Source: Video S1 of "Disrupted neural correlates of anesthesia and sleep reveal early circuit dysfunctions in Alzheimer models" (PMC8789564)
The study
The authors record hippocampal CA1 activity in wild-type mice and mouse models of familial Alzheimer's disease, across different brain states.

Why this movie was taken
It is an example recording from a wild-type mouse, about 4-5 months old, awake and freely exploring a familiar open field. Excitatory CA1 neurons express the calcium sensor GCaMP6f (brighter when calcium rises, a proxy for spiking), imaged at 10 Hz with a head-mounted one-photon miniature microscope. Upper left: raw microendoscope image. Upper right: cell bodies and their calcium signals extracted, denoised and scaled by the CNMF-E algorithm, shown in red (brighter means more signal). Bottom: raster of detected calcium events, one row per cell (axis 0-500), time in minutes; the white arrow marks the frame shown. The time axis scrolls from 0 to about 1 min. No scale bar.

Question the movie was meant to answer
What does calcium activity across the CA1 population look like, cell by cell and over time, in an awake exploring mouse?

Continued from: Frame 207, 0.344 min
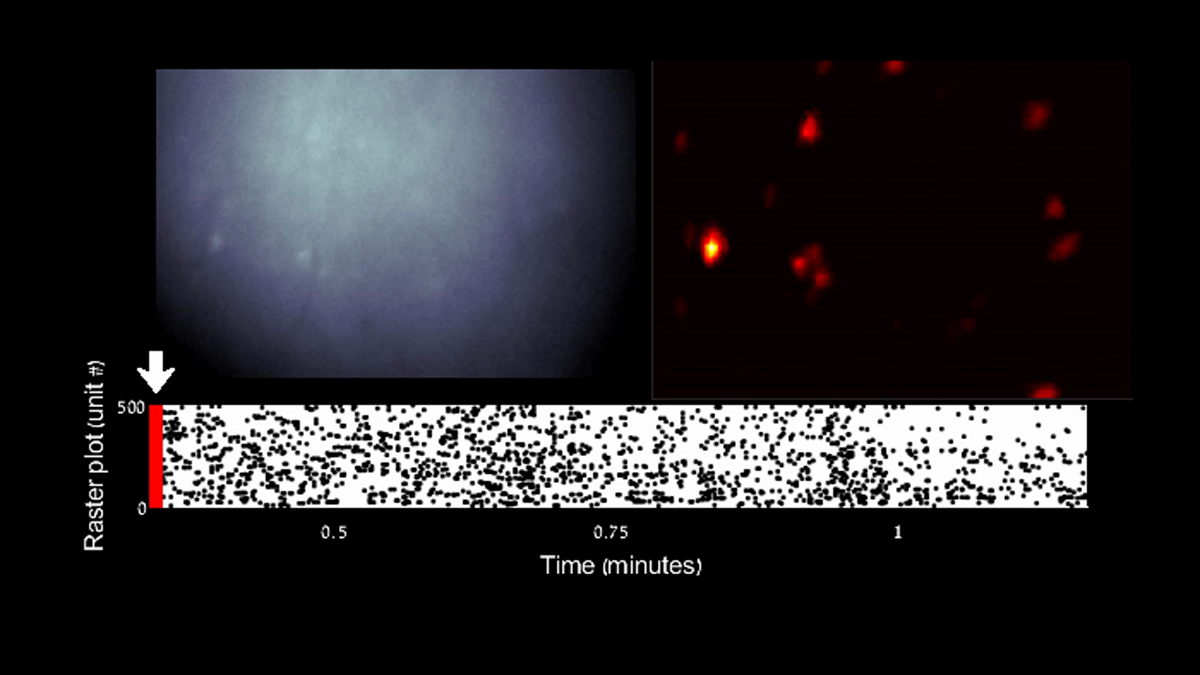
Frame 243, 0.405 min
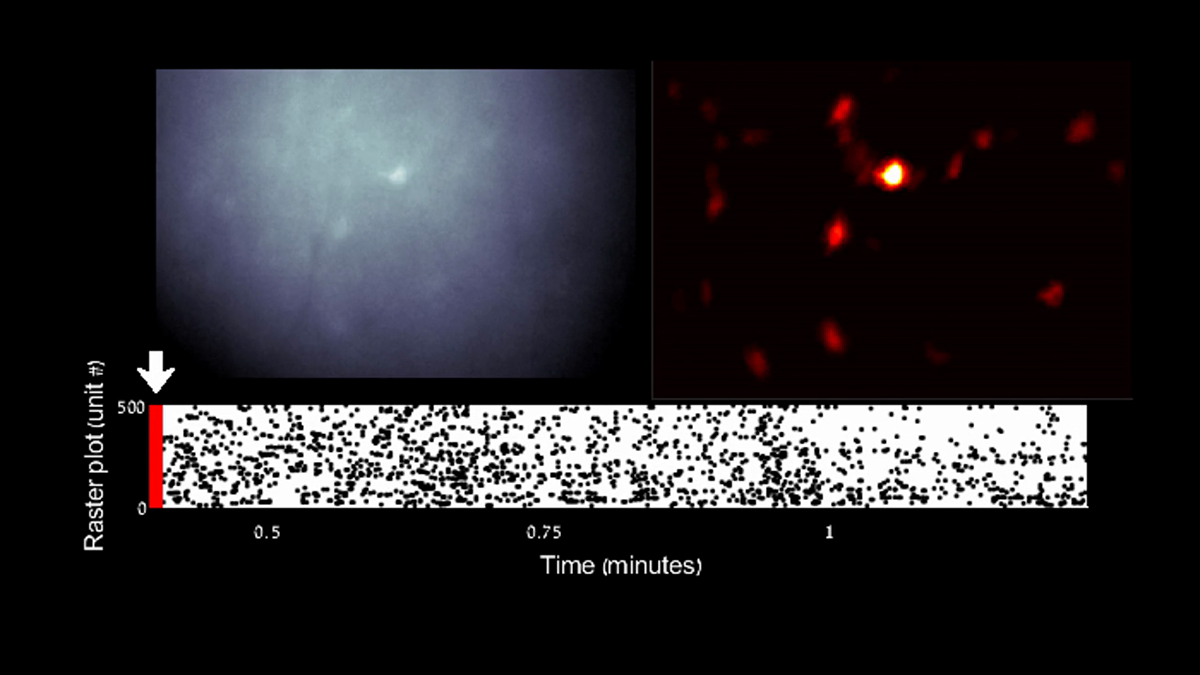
CA1 goes through another brief recruitment, a lull and a rebound, and one pyramidal cell ends the interval with one of the strongest transients so far. The edge cell that led at 0.344 min loses most of its signal within 0.7 s. Recruitment then broadens, and at 0.365 about twenty cells carry signal, led by a mid-field cell that is dim 0.6 s later. Activity thins and weakens by 0.385, apart from one upper cell, as expected when few new bursts replace those ending.

Another upper cell, active at 0.375, is nearly dark at 0.385, then takes the lead at 0.395, consistent with a second burst about 1.2 s later. A cell at the lower border instead fades over nearly 2 s, suggesting some continued spiking.

By 0.405 a cell dark 0.6 s earlier dominates, plainly visible in the raw image. Its fast rise fits a burst of many spikes. The faint halo and trail beside it could be weakly active neighbours or spillover, so they do not show spread of activity between cells.

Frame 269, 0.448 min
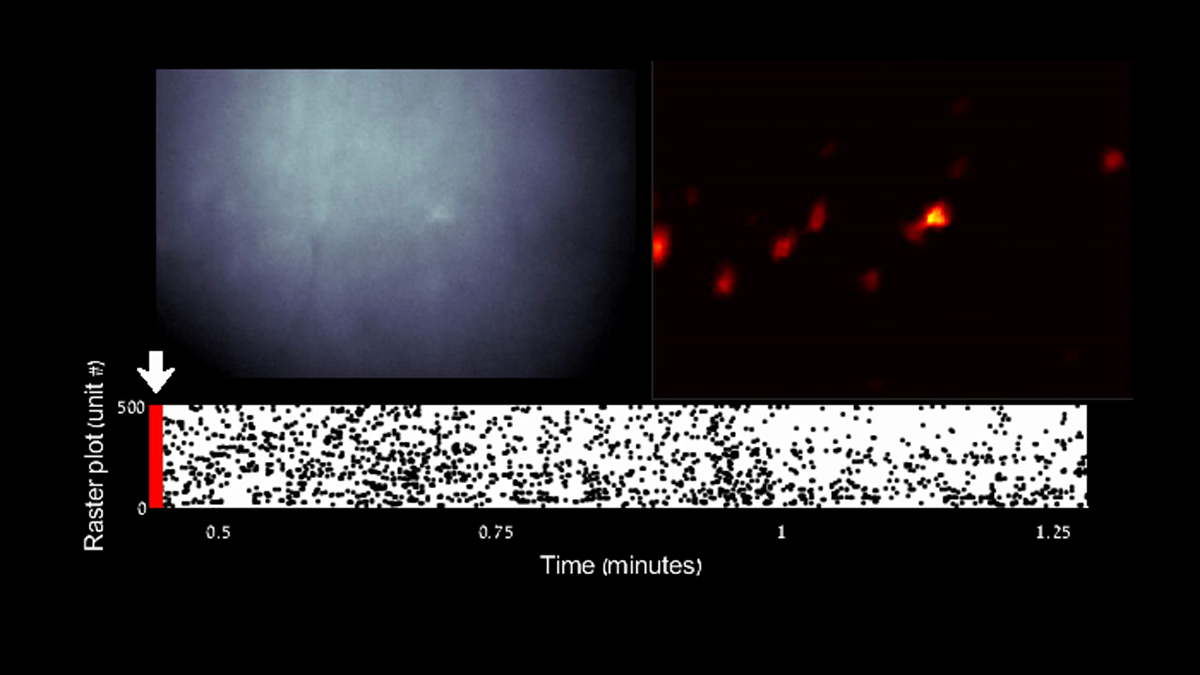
CA1 replaces one dominant pyramidal cell with a patch of neighbours, recruits more widely, then sags and rebounds. The very strong cell of 0.405 min dims within 0.4 s and is gone by 0.426, as expected without further spiking. By 0.420 a broad, irregular signal low in the field leads. It separates into weak patches by 0.433, which suggests several overlapping cells rather than one burst. Many of these cells have fired before: seven of about thirteen well-separated cells that burst at 0.415–0.435 also burst at 0.205–0.235, when chance would give about two. A return to the same place or behaviour could re-engage such a group, but neither is shown.

At 0.433 over a dozen cells are moderately lit with no clear leader, and by 0.441 most have faded. Three adjacent low cells peak in turn at 0.428, 0.433 and 0.441. Steps of about 0.3–0.5 s are far too slow for direct synaptic relay, and excitatory connections between CA1 pyramidal cells are known to be weak (PMC13742412), so shifting shared input or chance is likelier.

By 0.448 a cell dark 0.2 s earlier leads, also visible in the raw image. Its tail overlaps a faint pair active at 0.433, so part of it may be a neighbour firing again.

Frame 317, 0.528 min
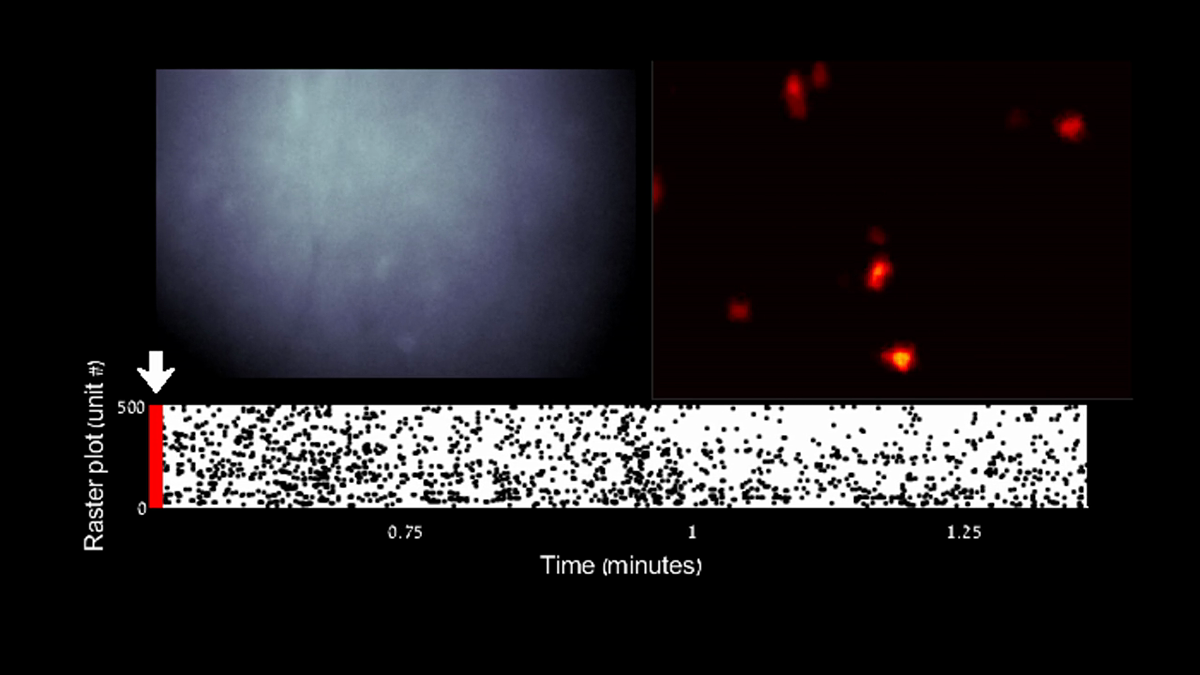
CA1 recruits widely, quietens to mostly weak signals, then concentrates strong activity in a few pyramidal cells. The cell leading at 0.448 min is almost gone by 0.462, when more than a dozen scattered cells are lit and a distant one dominates. As that cell fades, one near the side edge fires the strongest transient of the interval at 0.467, dimming within half a second, and two mid-field neighbours take over by 0.475. Both have largely faded by 0.488, consistent with bursts that ended without much further calcium entry.

Activity also lasts unequally. One upper cell is moderate at 0.488, builds up to 0.507 and is still visible at 0.515, which needs continued or repeated spiking, whereas several leaders last less than a second. It lies where the leader of 0.395 was, so it is probably the same cell active again after 6 s.

By 0.515 no transient is very strong, perhaps because excitation fell or inhibition rose. Within the next 0.8 s, two separated lower cells, nearly dark before, become strongest, and both show in the raw image. Shared drive or chance could explain their overlap. The upper of these two nearly coincides with a cell active at 0.448, so it may be firing again, though an overlapping neighbour is possible.

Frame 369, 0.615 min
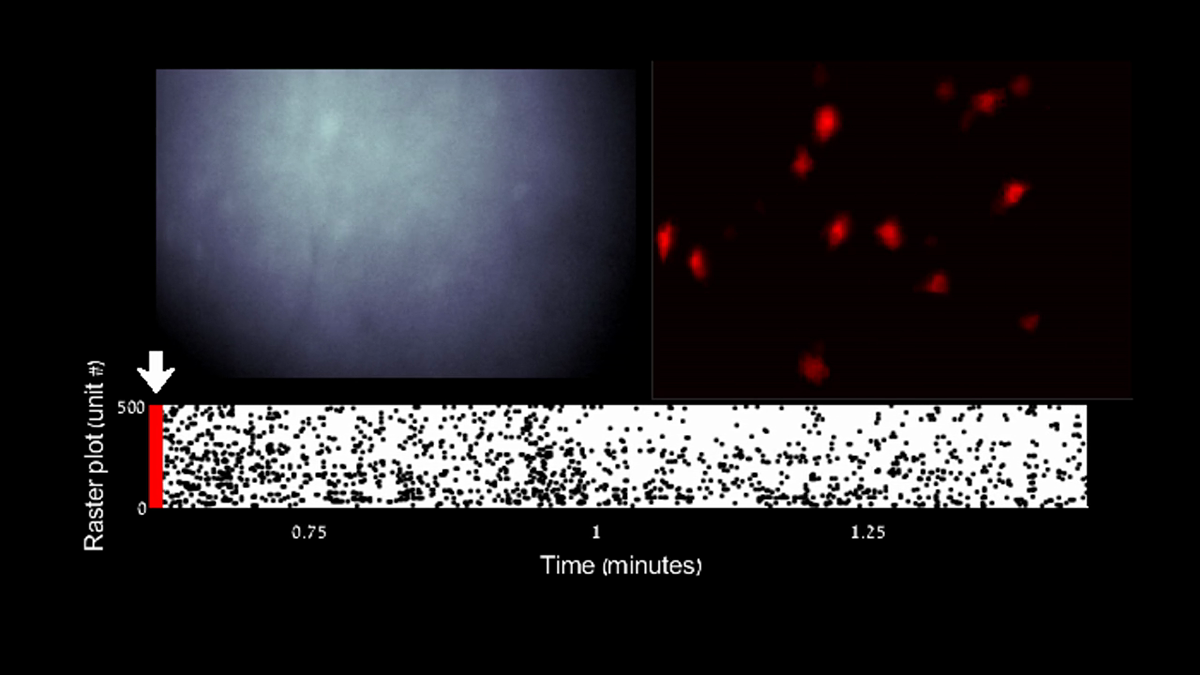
Some CA1 pyramidal cells return after silence in this interval, so the turnover redraws partly from the same cells. Both leaders of 0.528 min have faded by 0.543, when a cell near the side edge dominates. It is faint by 0.557, bursts again even more strongly at 0.562, about 1.2 s after its first peak, then goes quiet and is moderate once more at 0.615, some 3 s later. Similarly, a cell at the lower border is lit at 0.557, dark at 0.572–0.587 and lit at 0.600. Re-entry into a place field or renewed input could explain these returns, but position is unknown.

Activity dips at 0.557, then spreads to about a dozen or more cells at 0.572, the strongest also visible in the raw image. One upper cell still lit from that group peaks at 0.582 together with a cell below it, a distant one follows at 0.587, and all weaken by 0.600. After brief strong transients in other cells at 0.604–0.610, about a dozen scattered cells carry moderate signal at 0.615 without one dominant burst, so drive is more evenly shared but still far from population synchrony.

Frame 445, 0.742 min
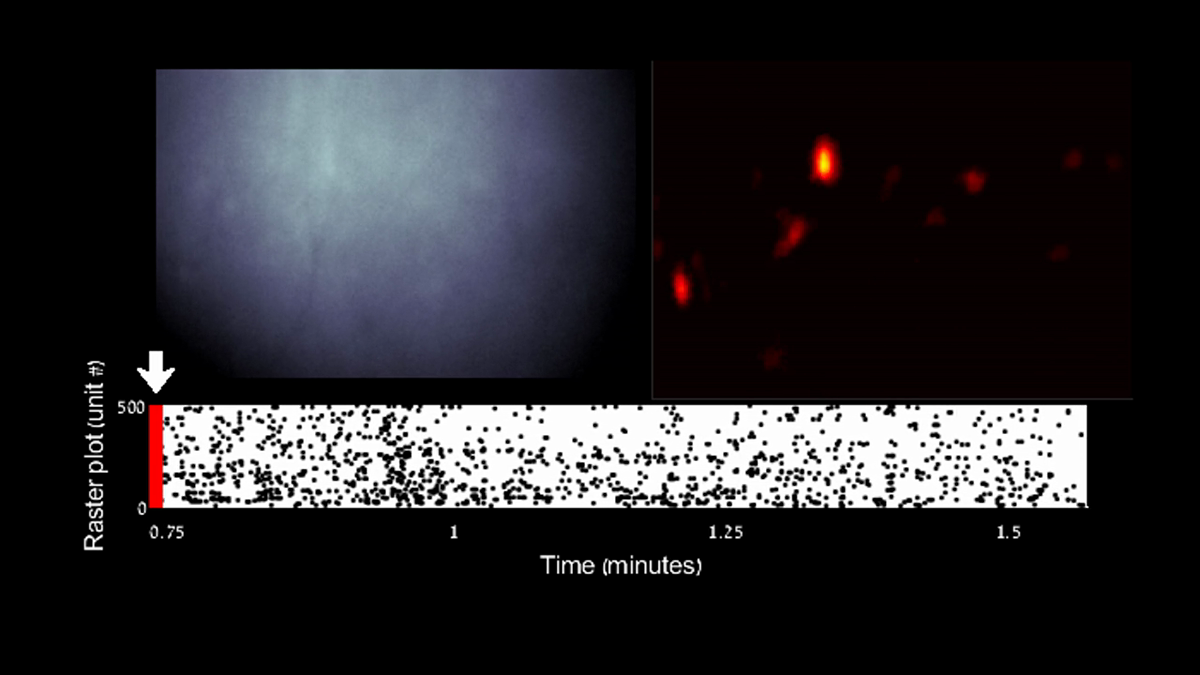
An ensemble that CA1 used half a minute earlier comes back in this interval. At 0.655–0.69 min many of the pyramidal cells that burst at 0.12–0.15 fire again: of about 170 well-separated cells, fourteen are active in both spells, where chance would give about five, and the raw image shows the same match. A side-edge cell leads at 0.657–0.661, its neighbour, one of the returning cells, takes over at 0.667–0.671, and about two dozen cells are lit by 0.679. In other work CA1 ensemble activity over one second is enough to decode location (PMC10842170), so a return to the same place could reactivate the group, but position is not shown and a repeated behaviour would also fit.

The number of active cells and the strength of single transients vary separately. Activity thins by 0.701, yet one cell then bursts to full strength at 0.704–0.707. By 0.721 four cells are strong. One closely matches a cell lit at 0.615, suggesting renewed firing after about 6 s. By 0.742 it has dimmed while a close neighbour is bright, and an upper cell leads. This leader overlaps a cell that was moderate at 0.717–0.721, but its signal is centred differently, which favours an adjacent cell.

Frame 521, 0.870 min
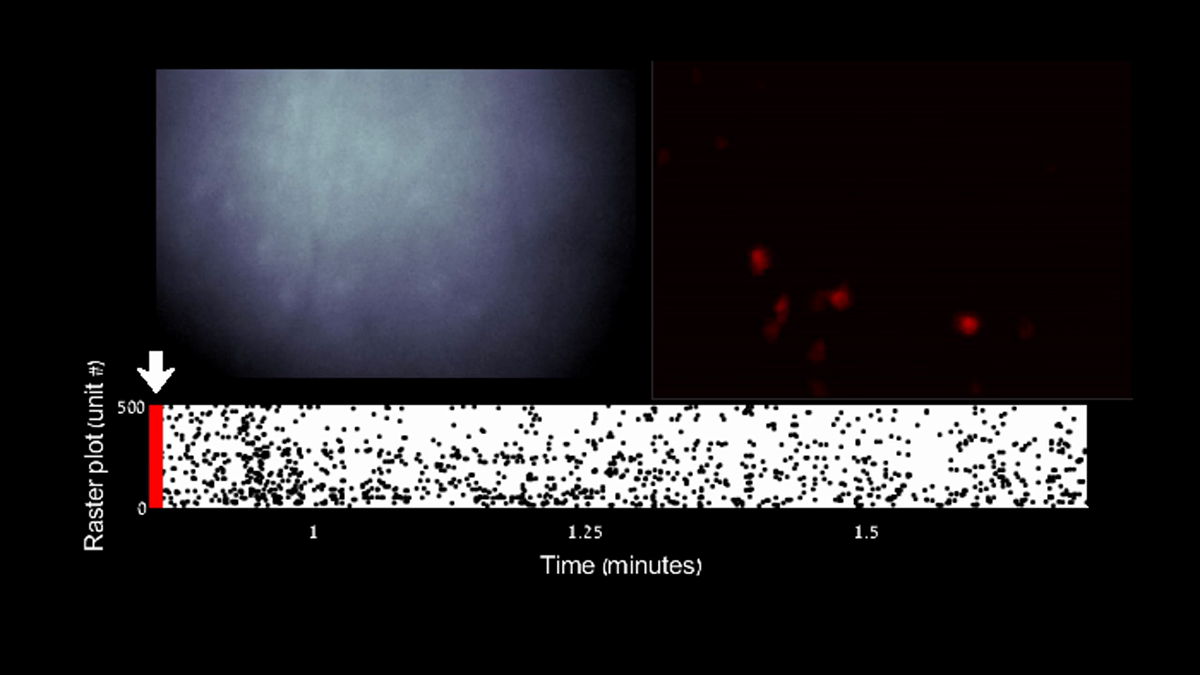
CA1 goes on re-engaging groups of pyramidal cells used earlier, then drops into a low-amplitude spell. The upper cell that led at 0.742 min fades almost fully by 0.757 and fires again, more weakly, at 0.761 and 0.771; a side-edge cell does likewise on a smaller scale.

At 0.784 two separated cells dominate, an upper one that is plain in the raw image and a lower one. Both were prominent together near 0.222, and eight well-separated cells fire in both spells where chance would give two or three. The upper one leaves only a faint trace at 0.806, while a mid-field cell weak at 0.784 strengthens, consistent with renewed spiking. Another single cell leads at 0.828 and is gone by 0.848, when over a dozen cells share modest activity. They include the central patch that dominated at 0.254, and the edge cell that peaked just after it at 0.261 again follows it, strongly, at 0.855. Ensembles of the first half-minute are thus returning in roughly their original order, as retracing a route could produce, though position is not shown.

By 0.870 only five to ten cells remain, mostly in the lower field, probably reflecting weaker drive or stronger inhibition. The raster's uneven density shows that total CA1 output fluctuates over seconds too.

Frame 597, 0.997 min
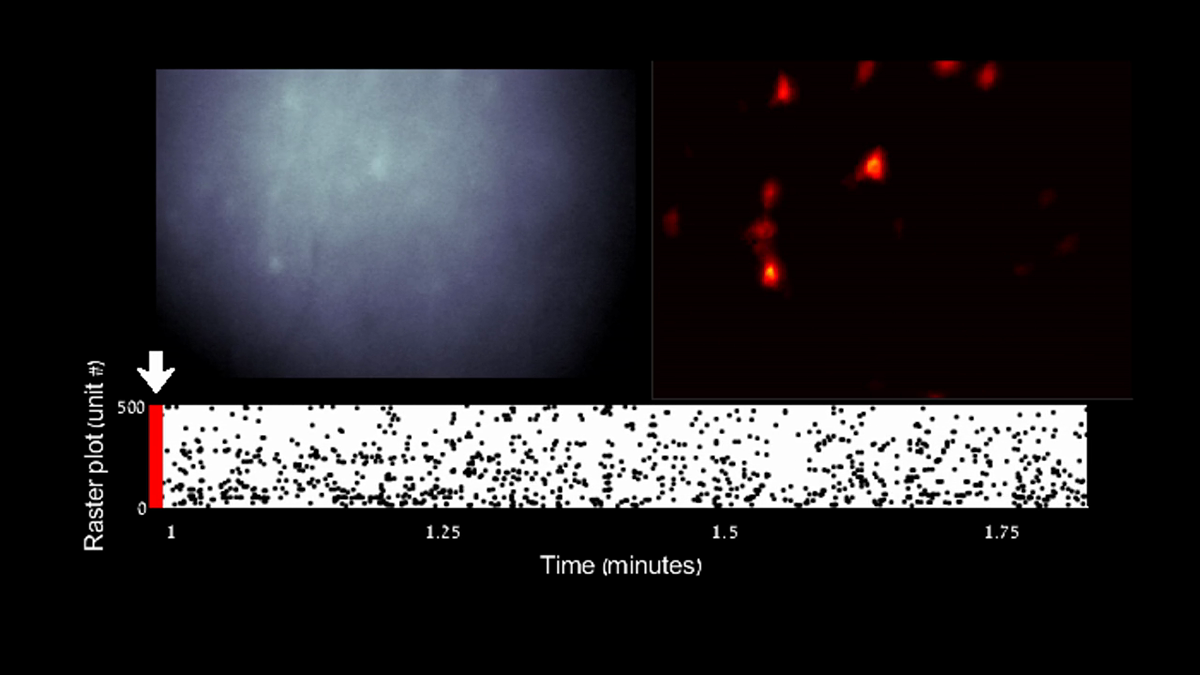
CA1 comes out of its quiet spell into a recruitment at least as broad as that of 0.68 min, then narrows to a few strong bursts. At 0.891–0.911 only about five to twelve pyramidal cells carry signal, mostly weakly, apart from one strong central burst at 0.896. By 0.933 about fifteen to twenty are lit across the field, and similar numbers persist through 0.955 and 0.975, matching the dense raster band at 0.94–0.98. Many of the lit cells are replaced within each 1.3 s step, so the band reflects a few seconds of raised drive, or relaxed inhibition, drawing in successive cells rather than one synchronous burst. Faster movement could provide that drive, but behaviour is not shown.

That central site keeps re-brightening, near 0.905, 0.915, 0.931 and 0.948, before fading by 0.955. Its centre shifts slightly between peaks, so two overlapping neighbours are probably bursting repeatedly there. By 0.997 about ten cells remain clear. Two that were dark 1.3 s earlier dominate, both visible in the raw image; one, ending a column of weaker neighbours, had already burst at 0.982 and nearly faded before firing again at 0.995. A side-edge cell is fading after repeated bursts.

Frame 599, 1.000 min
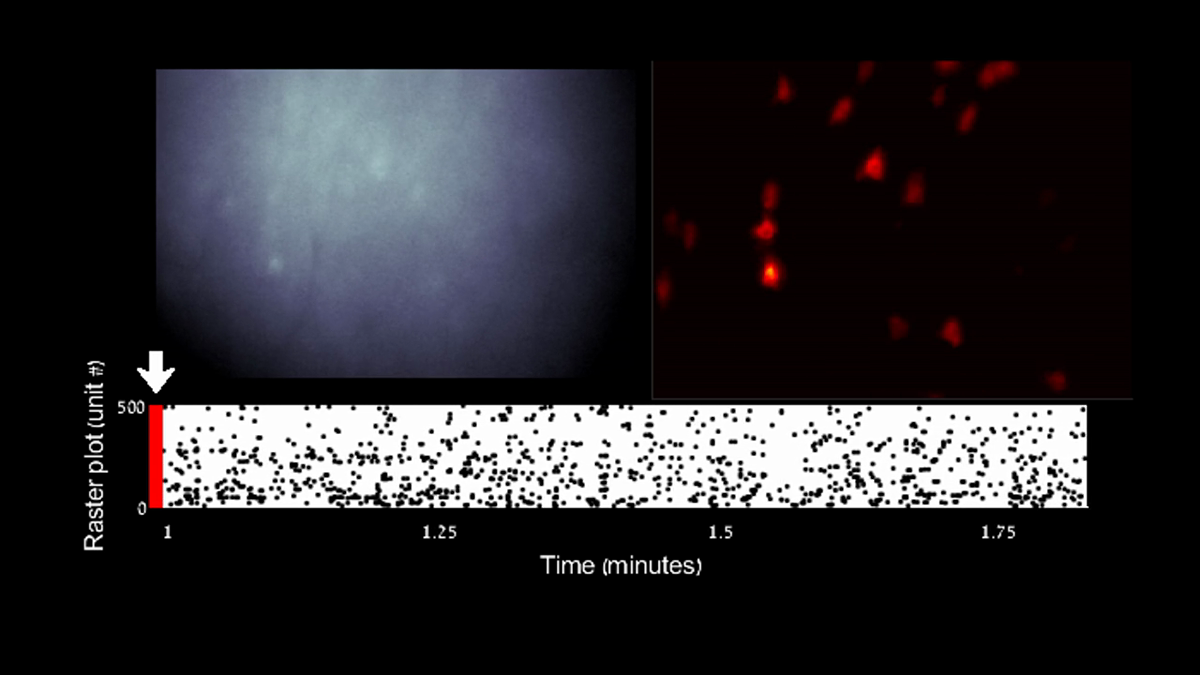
CA1 recruits a fresh group of pyramidal cells within about 0.2 s, while the two cells that led at 0.997 min follow different courses. The upper leader dims at each step and weakens in the raw image, as expected if its burst has ended. The leader at the end of the column brightens by 0.998 and then slips back, suggesting a little more spiking before decay. The column's middle member also rises by 0.998 while the one above it does not, so these are probably separately firing neighbours.

Newcomers appear in two steps: first a lower cell, an edge cell and one beside the upper leader, then several along the upper field and lower border. Nearly twenty cells are now lit, mostly modestly. Onsets within 0.1–0.2 s fit brief shared excitation or a dip in inhibition, but chance remains possible, and CNMF-E denoising can sharpen onsets.

The last note's narrowing to a few bursts was therefore only momentary.

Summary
CA1 pyramidal cells turn excitatory input into spike bursts, probably restrained by local inhibition. Each burst lets calcium in and brightens GCaMP6f, and the signal fades with a time constant of about 0.35 s once spiking stops. At 0.000 min about two to three dozen cells carry signal, and most of that group is replaced within 1.6 s. This turnover continues throughout. Some cells fire once and fade in under a second; others burst repeatedly (0.030–0.062) or flicker for over a second (0.102–0.120). Lulls near 0.057, 0.202 and 0.231 min end with new cells joining and some earlier ones returning. Single strong transients dominate at 0.147, 0.294 and 0.405, whereas at 0.615 about a dozen cells share moderate activity. The turnover is not random: groups first active between 0.12 and 0.27 min return between about 0.66 and 0.86 min in roughly the same order. After a weak spell at 0.87–0.91, about fifteen to twenty cells at a time are lit from 0.933 to 0.975, with membership still changing. By 1.000 a fresh, mostly modest group has joined a strong cell. Place-related drive could produce this pattern, but position is not shown.

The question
The movie answers it partly. It clearly shows that activity is sparse, scattered and constantly changing, yet partly repeating: from about four to about three dozen cells are lit at once, out of a raster reaching 500 units. The frames at 0.000, 0.147, 0.344, 0.615 and 1.000 min show different ensembles, and the raster shows events across nearly all rows, with denser bands such as 0.94–0.98 min but no population-wide synchrony. Even its densest half-second holds only about twice the average, against seven times or more in the same study's recording of a wild-type mouse under anaesthesia, whose field of view appears to be the same. The movie does not explain why cells fire, since position, speed and theta are not shown. Calcium also reports spiking only indirectly. One mouse, watched for one minute, cannot establish what is typical or distinguish healthy from diseased activity.

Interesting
1. Ensembles recur in sequence. Cells active together at 0.12–0.15, 0.205–0.235 and 0.245–0.27 min are re-engaged at 0.655–0.69, 0.765–0.80 and 0.83–0.86, with two to four times more shared cells than chance, and the raw image shows the same matches. The delay grows from about 0.54 to 0.59 min, so the second run is slower. Retracing a route more slowly through the same place fields is the likeliest cause; a repeated behaviour or an internally generated sequence could also fit. I am confident of the recurrence, not its cause. Tracking position and speed would decide.

2. Close neighbours are active together slightly more often than shuffled data predict (for example a central pair peaking at 0.212–0.216 and at 0.237 min), but the excess vanishes within about two to three cell widths. This could mean shared input, but signal mixing between overlapping cells would look the same. Confidence in shared input is low. Two-photon imaging would test it.

3. Raster events thin to about half after about 1.0 min (visible ahead of time in the later frames); the higher-numbered rows already begin to thin near 0.73. Lower arousal or less movement could reduce drive, but detection thresholds or unit sorting could also explain it. Bleaching fits less well, because the raw glow falls only about 10%, mostly in the first 0.4 min. I am fairly confident of the thinning, not its cause. Running speed and local field potential, recorded for longer, would separate these.

4. The number of active cells and the strength of single transients vary separately (one cell dominates at 0.657 min, about two dozen are modestly lit at 0.679). Inhibition might set recruitment while input sets burst size; the mechanism is speculative. Interneuron imaging or silencing, with CA1 spike recording, would test it.

